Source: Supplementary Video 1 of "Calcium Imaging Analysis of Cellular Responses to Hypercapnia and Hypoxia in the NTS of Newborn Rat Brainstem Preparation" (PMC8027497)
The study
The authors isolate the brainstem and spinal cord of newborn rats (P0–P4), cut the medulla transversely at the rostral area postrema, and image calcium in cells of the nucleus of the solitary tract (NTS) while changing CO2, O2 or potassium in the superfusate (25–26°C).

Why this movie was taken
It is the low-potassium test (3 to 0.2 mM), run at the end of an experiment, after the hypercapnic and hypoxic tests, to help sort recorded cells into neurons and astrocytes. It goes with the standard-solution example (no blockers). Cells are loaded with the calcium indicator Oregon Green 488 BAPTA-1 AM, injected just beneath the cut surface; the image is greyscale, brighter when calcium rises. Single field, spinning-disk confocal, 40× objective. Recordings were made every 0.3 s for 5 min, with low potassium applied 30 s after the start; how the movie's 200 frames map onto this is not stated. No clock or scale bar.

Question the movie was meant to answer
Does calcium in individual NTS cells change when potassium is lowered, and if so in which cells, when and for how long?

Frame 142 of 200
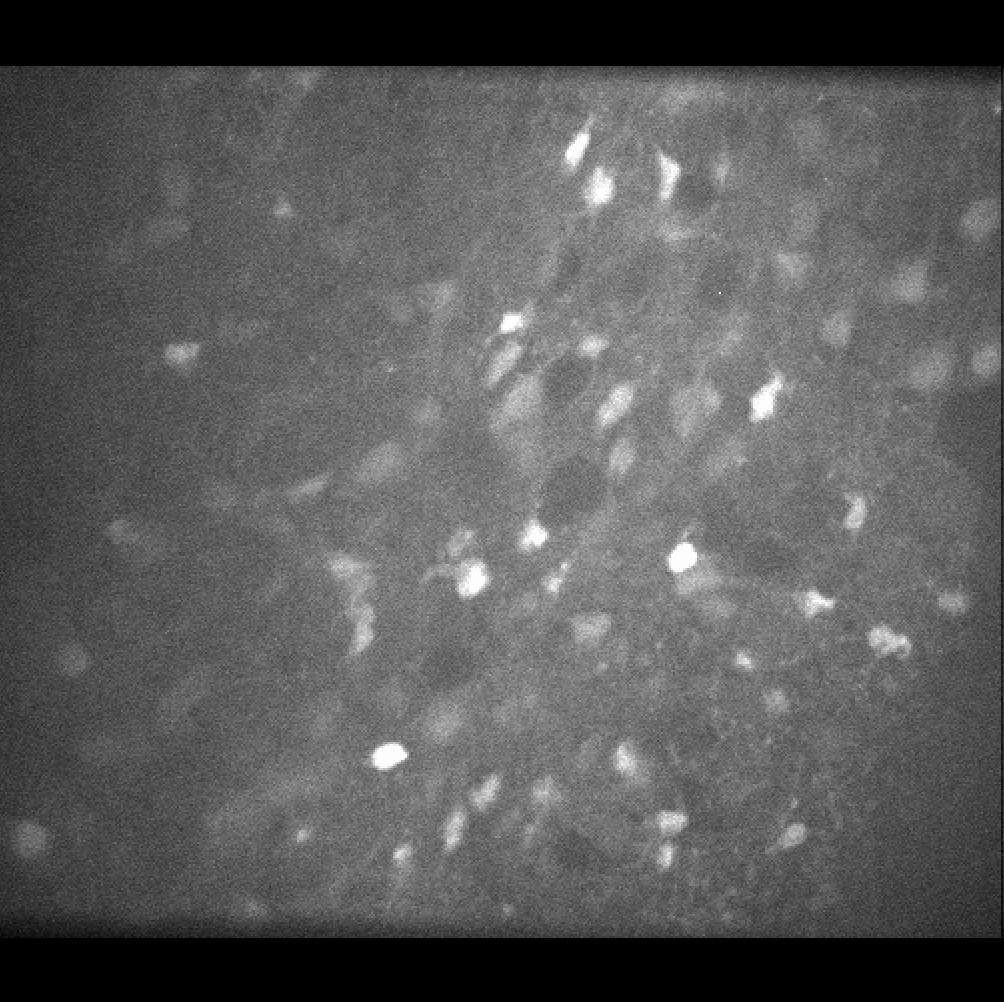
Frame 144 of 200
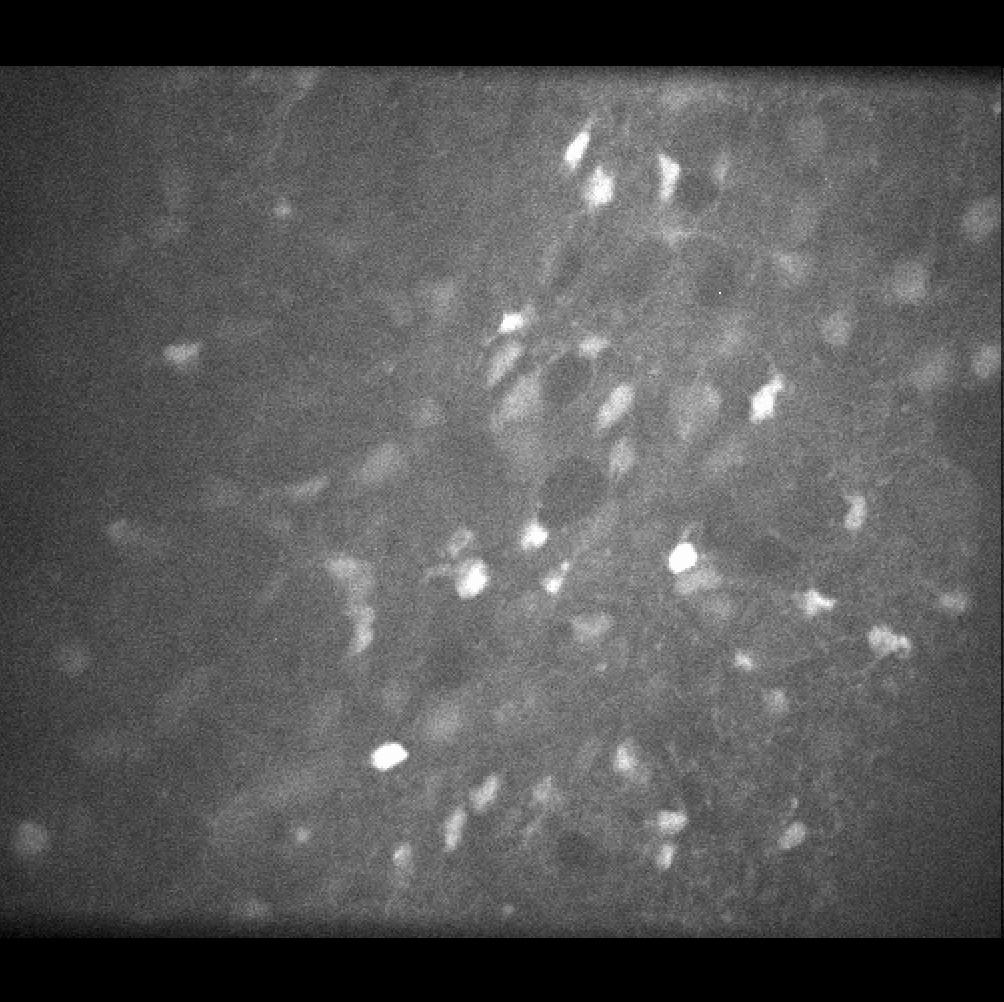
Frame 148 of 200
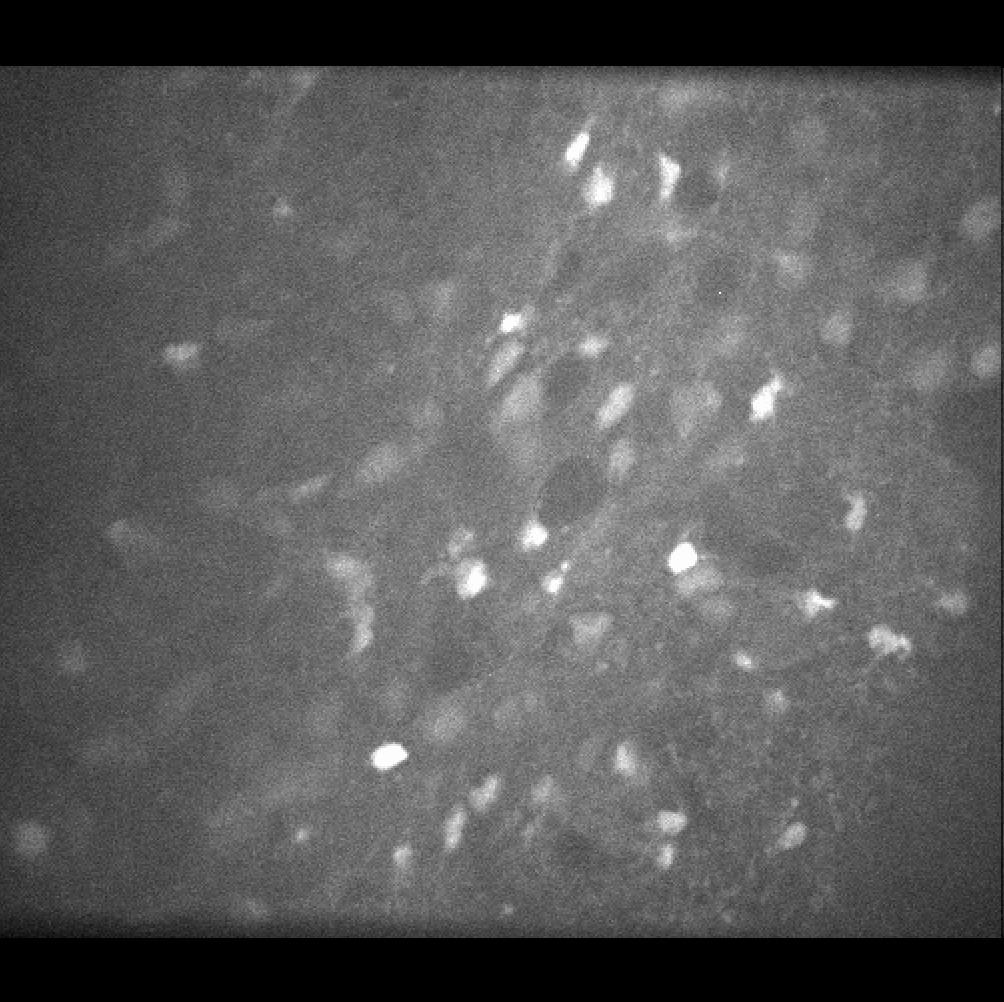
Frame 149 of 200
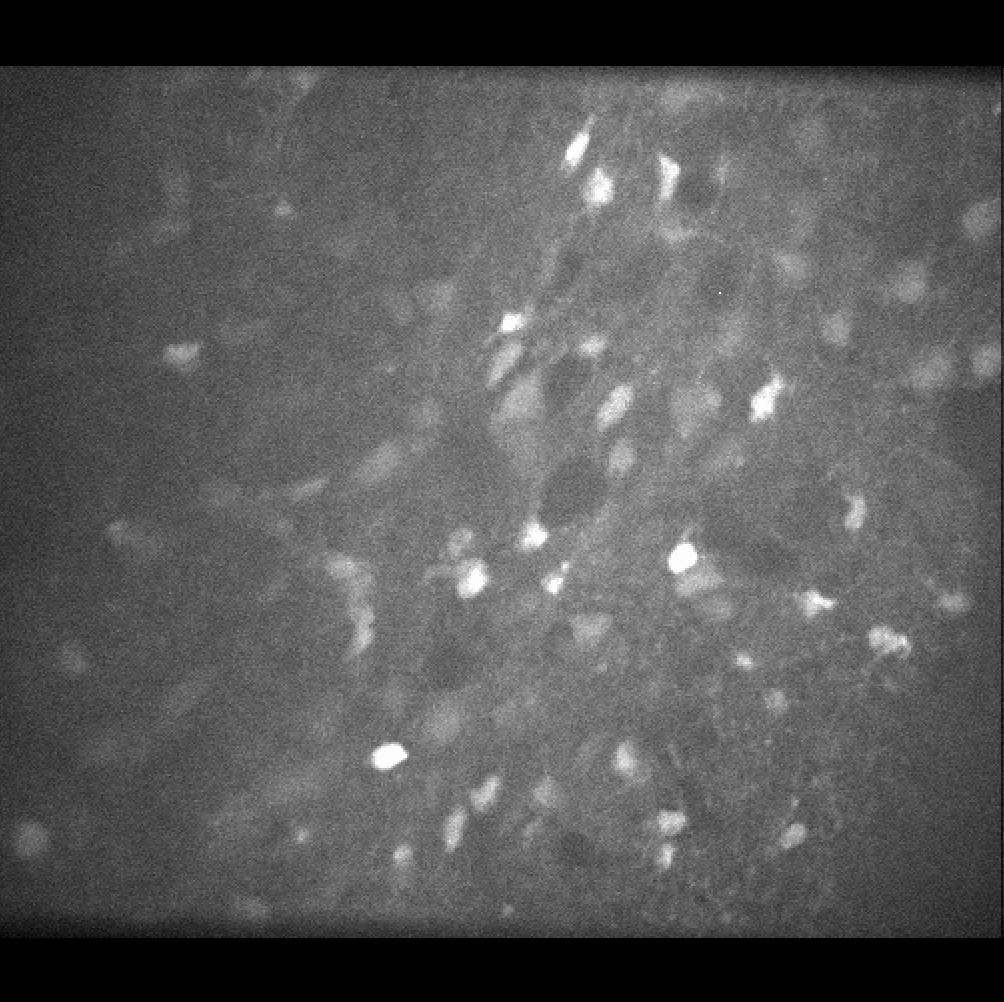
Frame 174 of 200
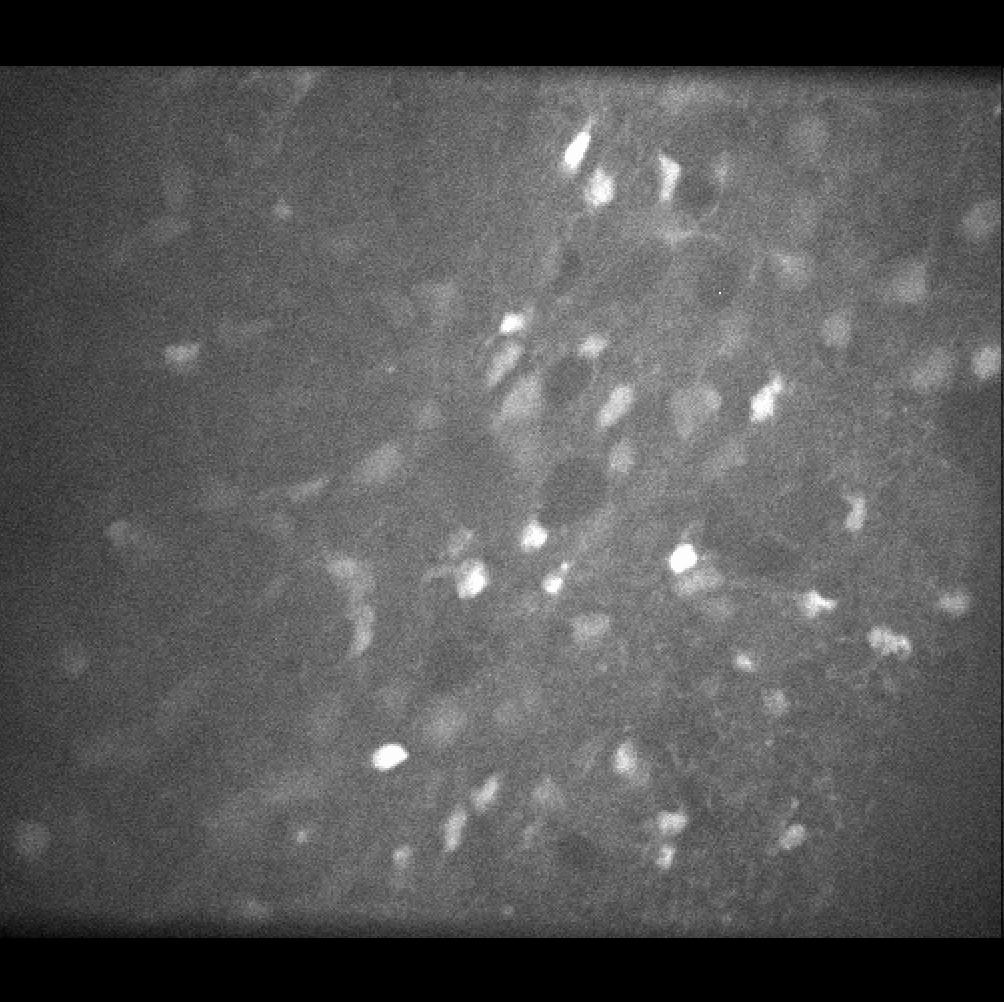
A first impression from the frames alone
Soma and bead step up together within a few frames, about 80 frames after a slow rise began to plateau. Seen: at frames 142-144 the small soma and the bead beside it brighten together and stay bright to frame 200. The responder on the oval and the curved-process cell do not change. In later sheets the bead lies in line with a faint oblique strand. The notes record a slow rise between frames 40 and 90 before this step. Inference: a sharp, held transition late in an unchanged solution looks like a threshold event across soma and process. With the upper rounded soma, this makes two cells with a slow-then-fast pattern, so it may be a response class. The bead could be a varicosity, a process crossing the plane, or a second small cell.

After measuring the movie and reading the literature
A two-stage calcium rise in one cell
After potassium was lowered, one small brainstem cell brightened gradually, held steady for over a minute and a half, then jumped again within about three seconds together with an attached bead and strand; the paper's own figure already plots this cell's trace.

The test that would decide the boldest reading, step rate in constant 3 mM potassium, cannot be run: the paper has one movie and its protocol shows no such recording. The nearest substitute goes against it. Across 176 spots, fast events crowd frames 47-90 (32 events), then fall to 0.7-1.0 per 10 frames after frame 120, near the 0.6-1.25 before the response, with few events. A jump at frame 143 is therefore not clearly caused by low potassium.

What is seen is secure. In one cell, the soma rises from frame 52-54, plateaus near frame 75, sags slightly, then gains 20% centred on frame 142.8 and holds. The bead beside it gains 15% centred on 142.5; the intervals overlap, so neither leads. The bead's step is its own: at its distance from the soma the change is 31 towards the bead and under 5 in 15 of 17 other directions. A strand beyond the bead and a one-sided patch step too, though the patch loses about half of its gain within 30 frames. None of four neighbours steps, drift is negligible and the field mean does not jump. Two cautions: the soma is partly clipped after the step, and the first rise includes a small fast event at frame 70, so 'slow then fast' is approximate.

The source paper already plots this cell. ROI 11 in Figure 2 sits beside the same triangular neighbour, just below the bead, and trace 11 shows a rise near 80 s, a notch near 100 s, and a held step near 214 s. At an inferred 1.5 s per frame the movie agrees; the soma correlates at 0.98 with my hand-read of trace 11, against 0.26, 0.71 and 0.66 for traces 9, 10 and 12. The text calls patterns 'rather complex' and counts cells regardless of pattern; I found no mention of the bead or two stages.

The explanation I keep is narrow: a putative astrocyte, by the paper's criterion, shows a gradual calcium rise and later one abrupt step shared by soma and bead. Cell type, ownership of the bead, threshold and mechanism are untested. The same cell fired sharply in hypercapnia, so a later, spontaneous event is at least as likely. A response class is not shown: 5 of 35 fast-responding spots had any prior rise of 5%, and only this one had 20%. The nearest outside result is conditional, persistent soma activation in hippocampal astrocytes (PMC11089000), related but process-first. Left as new is only the joint step of bead and strand in one cell. The original 0.3 s frames and a constant-potassium recording would decide.

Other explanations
(1) Focus shift or drift: about 0.05 px per frame at the step, neighbours unchanged; under 3%. (2) Global flash, splice or display rescale: field mean shows no jump at 143 and the authors' own trace has the step; under 2%. (3) Bead brightens only by soma glow: 31.3 towards the bead vs 4.6 or less in 15 of 17 other directions; under 3%. (4) Bead is a second small cell coupled to the first: same timing within about half a frame plus a stepping strand favours one cell; 15-20%, needs a fill. (5) Late step is a spontaneous or general event, not driven by low K+: the late event rate is near the early one, and the same cell gave a sharp multi-peaked rise in hypercapnia and none in hypoxia. This is at least as likely as the threshold reading; about 50%, the remainder being a low-K+ effect without a threshold. (6) Neuron: TTX-resistant low-K+ rises are plotted in other cells, but this cell was not tested; about 25-30%.

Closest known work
Nearest: PMC8027497 (opened; source), which plots this very soma's trace; left as new is only the co-stepping bead and strand, in 1 cell. PMC11089000 (opened in part): in mouse hippocampal astrocytes, events start in processes and reach the soma conditionally ('thresholding'), sometimes with nonlinear soma activation outlasting the processes by tens of seconds. Same: sudden persistent soma rise after earlier activity. Different: in vivo, arousal-driven, process-first over seconds; here soma and bead step together within about one 1.5 s frame. PMC12858143 (opened in part): varied NTS astrocyte responses to glutamate; other stimulus, no two-step class in the passages read. PMC3198395 (opened in part): spontaneous calcium fluctuations in up to 20% of preBotC astrocytes (abstract), which supports the spontaneous rival. PMC3506634 (opened, keyword only): nothing on low K+. Dallwig 2000, Dallwig & Deitmer 2002 and Hartel 2007, cited by the source for low-K+ astrocyte rises, were not returned by search and not read.

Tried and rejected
Soma-bead onset order: confidence intervals overlap, no order claimed. Global flash, drift and glow as causes: rejected. Late steps as a low-K+ effect: event rate after frame 120 is near the early rate, so not supported. My first scan started at frame 41 and kept one event per spot, so its onset spread could not serve as a baseline; a check replaced it for rates (early frames 13-46: 3 events; frames 1-12 cannot be tested). 'Purely slow first stage' rejected: a small fast event at frame 70. Two failed scripts fixed and rerun. A single-offset map of all 20 figure ROIs misplaces several (landmark offsets +9.6 to -15.6 px), so only ROI 11 (locally registered) and ROI 12 (found independently) are used. Traces were digitised by eye, so correlations are approximate. Scale-bar sizes not used.

